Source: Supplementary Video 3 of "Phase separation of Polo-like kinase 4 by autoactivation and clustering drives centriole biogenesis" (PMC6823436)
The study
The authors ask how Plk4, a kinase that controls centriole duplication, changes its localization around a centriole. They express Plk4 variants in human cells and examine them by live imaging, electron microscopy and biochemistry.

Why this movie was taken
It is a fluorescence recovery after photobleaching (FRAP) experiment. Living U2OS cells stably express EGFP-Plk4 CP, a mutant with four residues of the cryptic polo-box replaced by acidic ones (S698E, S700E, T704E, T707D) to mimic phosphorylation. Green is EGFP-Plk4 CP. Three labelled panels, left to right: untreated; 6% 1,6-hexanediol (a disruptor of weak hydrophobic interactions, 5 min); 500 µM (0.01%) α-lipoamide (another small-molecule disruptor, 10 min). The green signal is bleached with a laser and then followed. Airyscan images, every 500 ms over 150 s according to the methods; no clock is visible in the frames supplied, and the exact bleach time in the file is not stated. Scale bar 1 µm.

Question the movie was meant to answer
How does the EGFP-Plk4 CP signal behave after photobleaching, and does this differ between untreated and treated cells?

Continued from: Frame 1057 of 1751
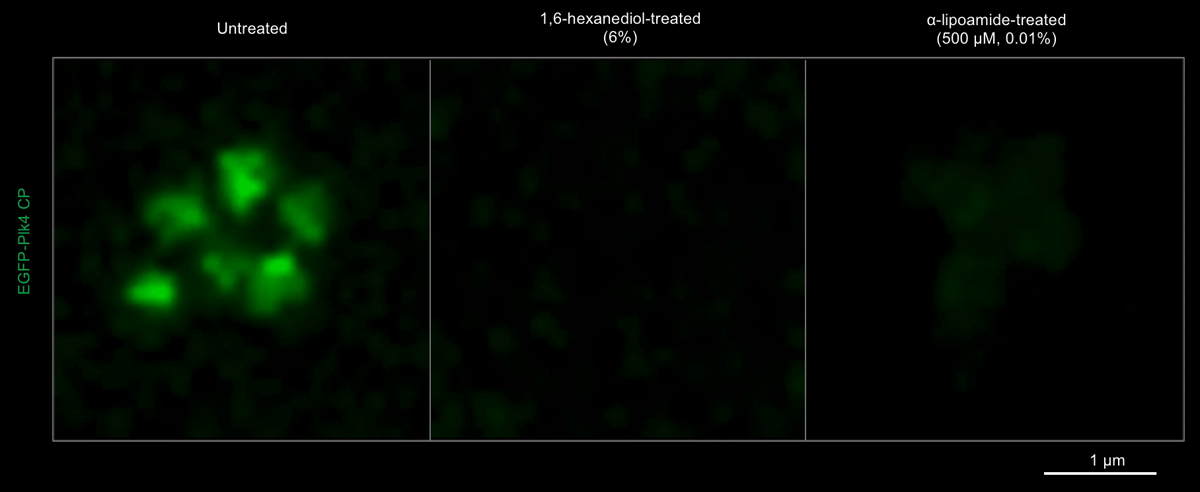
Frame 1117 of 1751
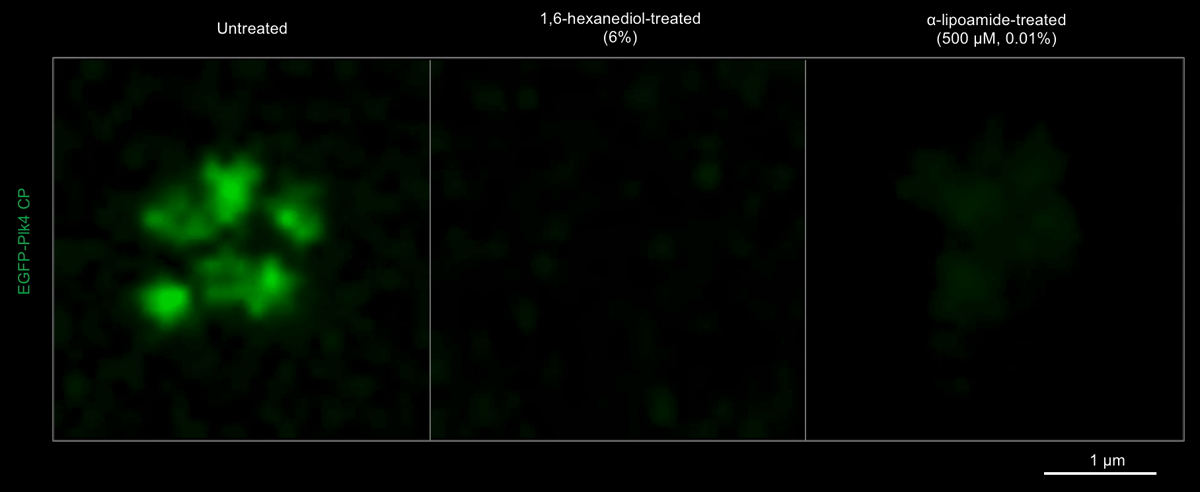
The detached Plk4 body keeps drifting back toward the untreated cluster, more gradually than before. It moves inward by about 0.15 µm while most of the other bodies shift slightly the opposite way, narrowing the centre-to-centre distance to the central body to roughly 0.5 µm. Continued return makes confined diffusion or a slack tether a little more likely, though it does not exclude a motor. The body remains compact, brightens by about a fifth and has not rejoined the others.

The central and lower-right bodies end up linked by a band of Plk4 CP signal. This pair has joined and separated before, so I would read close approach blurred together rather than fusion; fluid droplets that had truly coalesced should then relax into one rounder body, which is not seen. The other bodies mainly change outline, but the field as a whole still gains, to about four fifths of its displayed start, so unbleached kinase continues to enter.

The lipoamide-treated clumps stay dim, near 13%, and the hexanediol-treated cell forms no lasting focus.

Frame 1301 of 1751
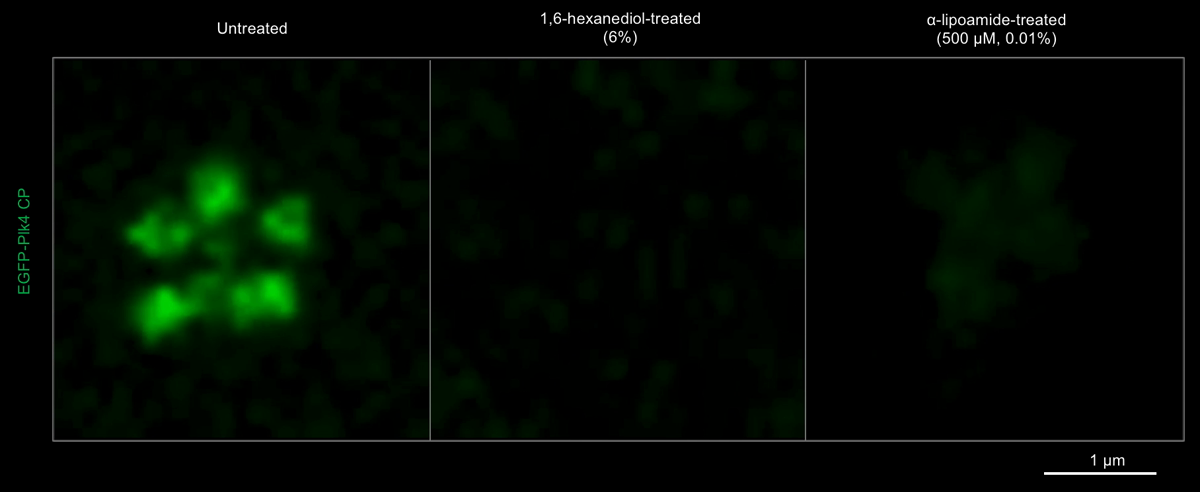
The excursion of the untreated cell's lower-left Plk4 body has ended. It moves a little further inward at first, then holds about 0.65 µm from the body above it, drifting with the cluster. Settling back among its neighbours fits a slack tether or a confining space better than sustained motor transport, though a paused motor remains possible.

The central and lower-right bodies separate again, supporting blurred close contact rather than fusion. A faint bridge of Plk4 CP now lies between the central and lower-left bodies, but neither rounds up with the other. The central body shrinks, breaks into specks and ends dim; with no matching gain next door, it has probably shifted out of focus, although loss of kinase is possible. Summed untreated signal levels off here at about 80% of its displayed start, with hollows that come and go, so net exchange has reached a plateau: what enters now roughly balances what leaves, is bleached by imaging or moves out of focus.

The lipoamide-treated clumps creep up only slightly, to about 13–14%, and the hexanediol-treated cell forms no lasting focus.

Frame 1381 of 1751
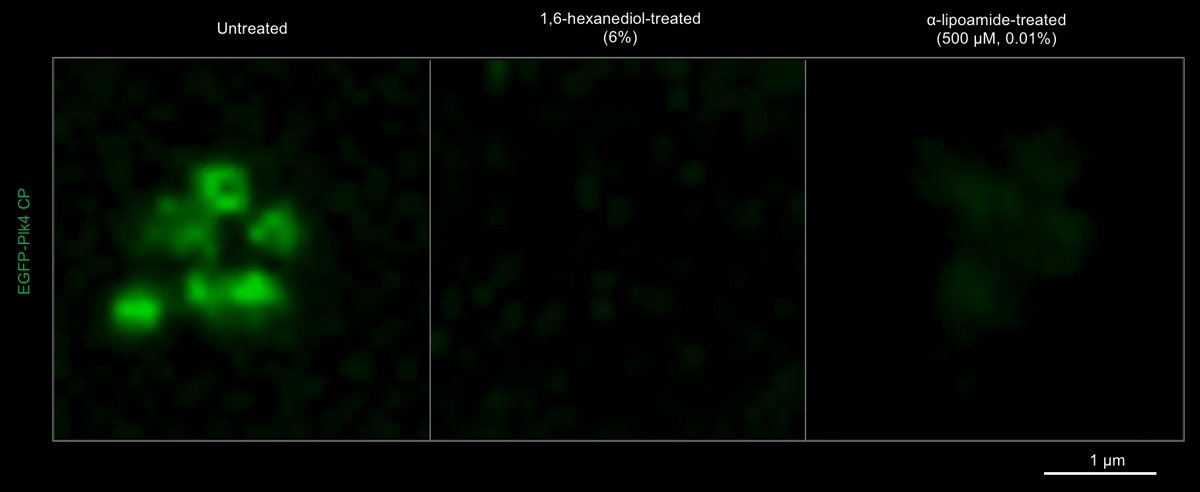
The untreated cell's lower-left Plk4 body has started a second excursion, so my last note was premature in saying its movement had ended. It stays near the cluster at first, then moves outward by about 0.2 µm, opening a clear gap where the faint bridge lay. The uppermost body barely moves and the lower-right and left bodies shift inward, so common drift cannot explain this. Going out, back and out again fits wandering on a slack tether or in a confined space better than directed transport. The body stays compact and bright.

Plk4 CP signal reappears beside the lower-right body as a second lobe. If this is the dim central body, its earlier fading was probably a shift in position or focus, not kinase loss; the two still do not round up together. The left body turns diffuse and dim, perhaps by leaving focus. The uppermost body's final hollow appears in one image, too briefly to call a centriole ring.

The untreated bodies stay at their plateau, while the lipoamide-treated clumps go on gaining by less than 1% of their start, still dim. The hexanediol-treated cell has no lasting focus.

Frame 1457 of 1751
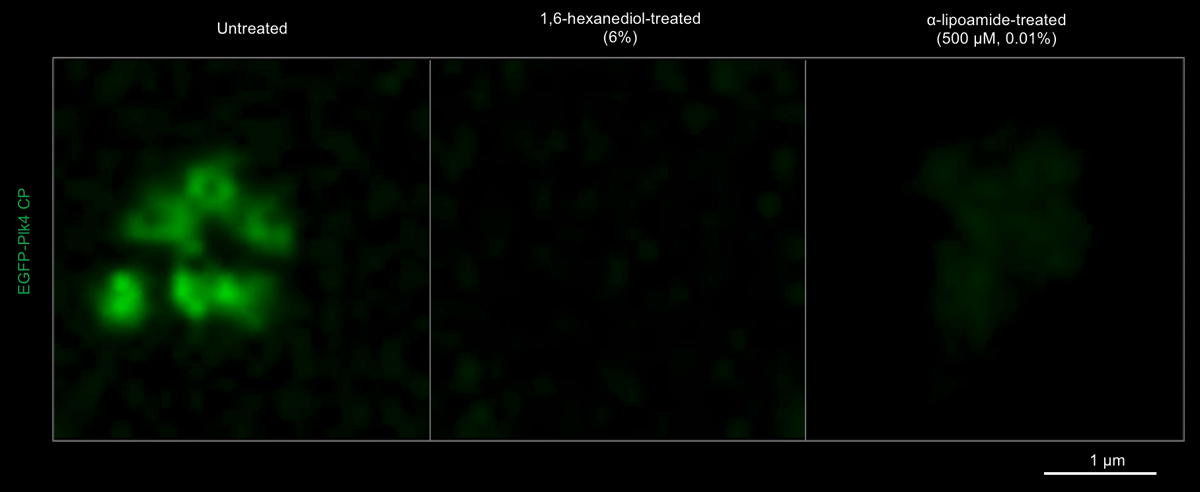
The untreated cell's lower-left Plk4 body does not continue the outward excursion I described last time. It drifts with the cluster, which shifts by about 0.1 µm, and also swings slightly sideways toward the left body. Its gap from the lower pair stays near 0.6 µm. Movement that stops within a limited range again fits a slack tether or confinement better than directed transport.

The second lobe beside the lower-right body persists, so the central body probably moved there rather than losing its kinase. The pair blurs into one bar and then shows two lobes again. Coalesced liquid would be expected to round up, so close contact without fusion remains likelier. The left body becomes more distinct again, supporting my focus explanation for its dimming.

The uppermost body fills in and then shows a hollow once more, and is about a tenth dimmer overall; recurrence makes a real cavity slightly more plausible, but noise or a shift in focus remains possible. The untreated bodies stay near plateau, the lipoamide-treated clumps reach about 15% of their start without levelling off, and the hexanediol-treated cell forms no lasting focus.

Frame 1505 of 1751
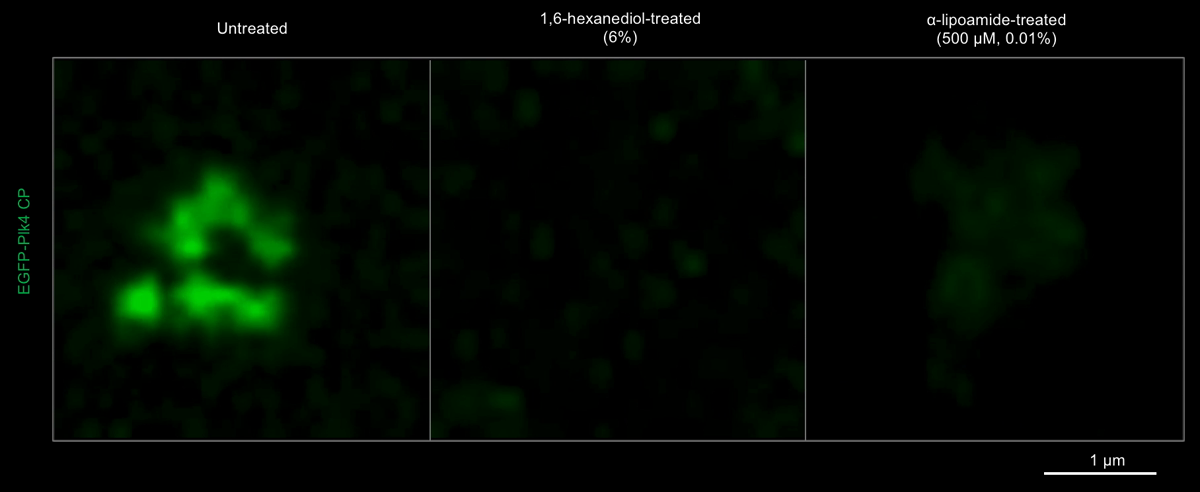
The untreated Plk4 assemblies are drawing slightly closer together, without fusing or taking up measurably more fluorescent kinase. The lower-left body hovers at first, then steps inward by about 0.2 µm. The lower pair shares some of that shift, so their separation closes by only about 0.1 µm. This second partial return again fits a slack tether or confinement, though neither is shown directly.

The upper bodies drift toward the lower row, and the left and uppermost bodies finally blur into an arch. They had looked separate one image earlier, so close contact or a tilt through focus is likelier than fusion. The lower pair also remains a lobed bar rather than rounding up. The uppermost body's hollow does not persist, which weakens my suggestion of a real cavity.

In the lipoamide-treated cell, a faint extension below the clump recurs in most images. It lies where a dim tail extended before bleaching, so it is probably slow Plk4 CP return to a standing part of the assembly rather than a focus shift, while overall brightness stays low. The hexanediol-treated cell still forms no lasting focus.

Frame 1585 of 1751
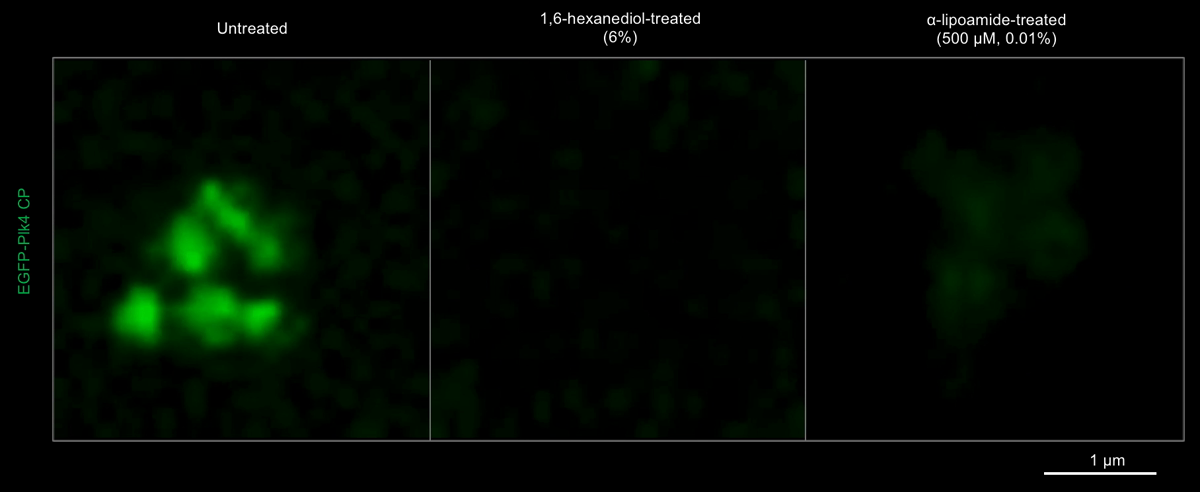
The untreated Plk4 assemblies keep changing partners at close range without lasting fusion. The arch I described last time comes apart first, leaving the uppermost, left and right bodies distinct, which supports close contact or tilt through focus. The uppermost body then merges in outline with the right one, and the two remain a mottled or slanting band of Plk4 CP to the end. This contact lasts over several images, so partial coalescence is possible, but the band has not rounded up as a freely flowing droplet probably would. The lower pair likewise opens a gap and closes it again, keeping two lobes.

The lower-left body makes no new excursion; it shifts about 0.1 µm with the cluster, probably through cell or stage drift. No body gains lasting brightness, so net exchange remains near plateau.

In the lipoamide-treated cell, the faint lower extension recurs, making noise alone less likely, but the clumps stay dim. The hexanediol-treated cell still forms no lasting focus.

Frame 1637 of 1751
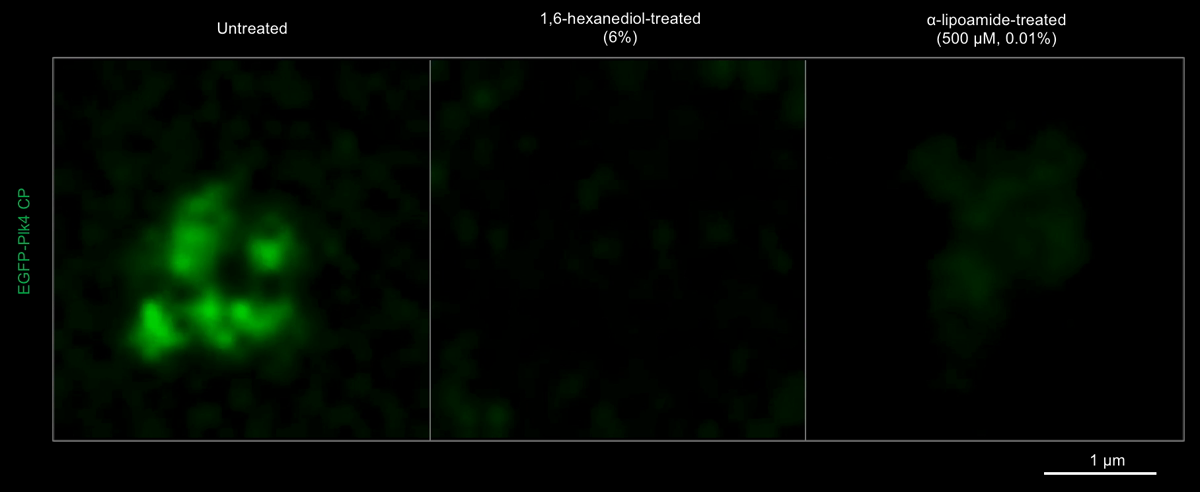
The untreated Plk4 assemblies keep touching and parting without lasting fusion. The band I thought might be partial coalescence comes apart: the uppermost and right bodies soon stand separate, so close contact or overlap in depth explains it better. The uppermost body then leans onto the left one, and the two end as a single elongated bar of Plk4 CP. As this contact is recent and has not rounded up, I would not call it fusion either.

The lower-left body moves inward by about 0.1 µm, narrowing its gap from the central body to roughly 0.5 µm, again as expected for a slack tether or confinement. The lower pair forms a continuous bar and finally breaks into several spots, but these appear in only one distinct image and are not evidence of splitting.

Net exchange remains near plateau. The lipoamide-treated clumps keep their dim outline, and the hexanediol-treated cell forms no lasting focus.

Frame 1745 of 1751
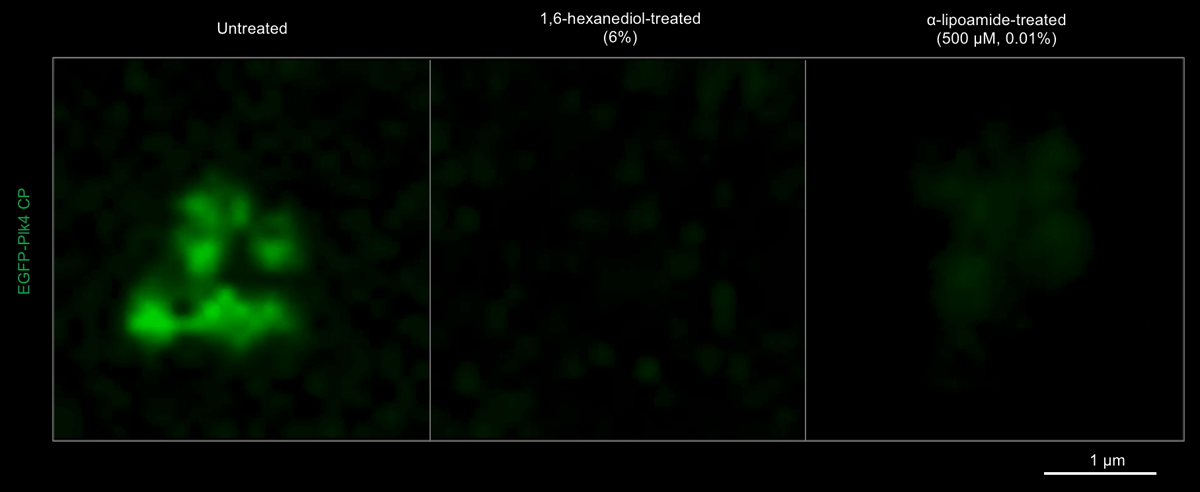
The untreated Plk4 assemblies finish as they have behaved since recovery levelled off: they touch and part at close range without rounding up, and gain no lasting fluorescence. The uppermost and left bodies stay in contact through most of the interval yet keep two bright centres, which suggests adhesion or overlap in depth rather than free coalescence, though slow fusion of a viscous material remains possible. A thin strand of Plk4 CP briefly links the left body to the lower row, then goes, so it is probably blur or noise. The lower-left body ends joined to the row by a narrow bridge, as it was earlier before separating again.

Together, the recovery supports extensive exchange with a mobile pool in the untreated cell, to roughly 75–80% of the displayed start. In the lipoamide-treated cell, the clumps reach only about 16% but are still rising, which fits slow exchange or a depleted pool at least as well as a small mobile fraction. In the hexanediol-treated cell, no focus re-forms; a return like the untreated one would have been obvious, so its lack of recovery is real, though damage to the cell or loss of the mobile pool could cause it. With one cell each, treatment effects stay provisional.

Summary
Plk4 CP gathers into compact assemblies that exchange molecules with a mobile pool. Frame number is only a rough clock: images are held unevenly, one pre-bleach image is repeated, and the roughly 195 images would cover about 98 s at 500 ms if consecutive, not 150 s. Bleaching falls between frames 58 and 61 (nominally 5 s). About six bodies in the untreated cell, faint patches in the hexanediol-treated cell and bright clumps in the lipoamide-treated cell all go dark together. In the untreated cell the surrounding haze refills first. The bodies follow in their original arrangement, while the cluster drifts by up to 0.3 µm: about 20% of the displayed start by frame 169, 40% by 397, 55% by 617 and two thirds by 813, levelling near 80% only at about frames 1117–1200 (nominally 95–103 s). The bleached assemblies therefore probably persisted as binding sites. One body moves outward, stalls near frame 1013, returns and keeps recovering meanwhile; the others touch and part without rounding up. The lipoamide-treated clumps regain their outline slowly and steadily, from 2% at frame 169 to 16% at the end, without a plateau. The hexanediol-treated cell re-forms no lasting focus.

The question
The movie answers for these three cells. Untreated Plk4 CP recovers extensively but incompletely (frames 1, 177, 1117). Its fraction is probably an upper limit, because the brightest pre-bleach pixels look saturated. Lipoamide-treated clumps recover far less and more slowly (frames 1, 397, 1745); as they are still rising, slow exchange or a pool depleted by bleaching fits at least as well as a small mobile fraction, and a black level clipped to zero may hide some weak signal. In the hexanediol-treated cell, at most 1–2% of the pattern is present, with no growth after the first few images, although a return of even one fifth would have been clear. The round bleached zone around its assembly also stays darker than its margin to the end, whereas the untreated surroundings refill within a few images. Hexanediol may thus have removed the mobile pool or harmed the cell generally: in other work it impairs kinases at 1% in vitro [PMC7948595] and immobilizes chromatin in living cells [PMC7898662]. The movie cannot separate this from a specific effect on Plk4. One cell per condition, no pre-treatment images and possibly different display scaling prevent general claims or rates.

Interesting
First, one untreated body moves to about 1 µm from its nearest neighbour, returns and partly repeats the trip (frames 850–1505), and its signal rises by more than half from frame 813 to 1117. Its supply probably comes from the cytoplasm rather than its neighbours, although better focus could add to the gain. The motion could mean a slack tether or confined space. I am confident of the motion but not the cause; tracking many bodies with and without nocodazole, alongside a centriole marker, would test it.

Second, untreated bodies repeatedly touch and part without rounding up (frames 1117–1745). They could be viscous, gel-like or anchored rather than freely flowing; in other work, cytoplasmic condensates of a Plk4 fragment did fuse [PMC6472344]. Confidence is moderate, because overlap in depth can mimic contact. Fast volumetric imaging, and bleaching half of one body to measure internal mixing, would help.

Third, five of the untreated bodies surround the sixth at about 0.5–0.8 µm, a pattern about 1.3 µm wide, against a Plk4 cylinder about 0.375 µm wide around a G1 centriole [PMC10501443]. Several Plk4 foci can surround one mother centriole, as when the kinase is inhibited [PMC10501443], but this pattern looks too wide for that unless the foci have grown or detached. The bodies might instead sit on several centrioles or be assemblies away from any centriole; another movie of the same construct shows stars and micrometre-long rods, which favours self-assembly. Confidence is low; co-imaging Cep152 and centrin, followed by electron microscopy of the same cell, would distinguish them.

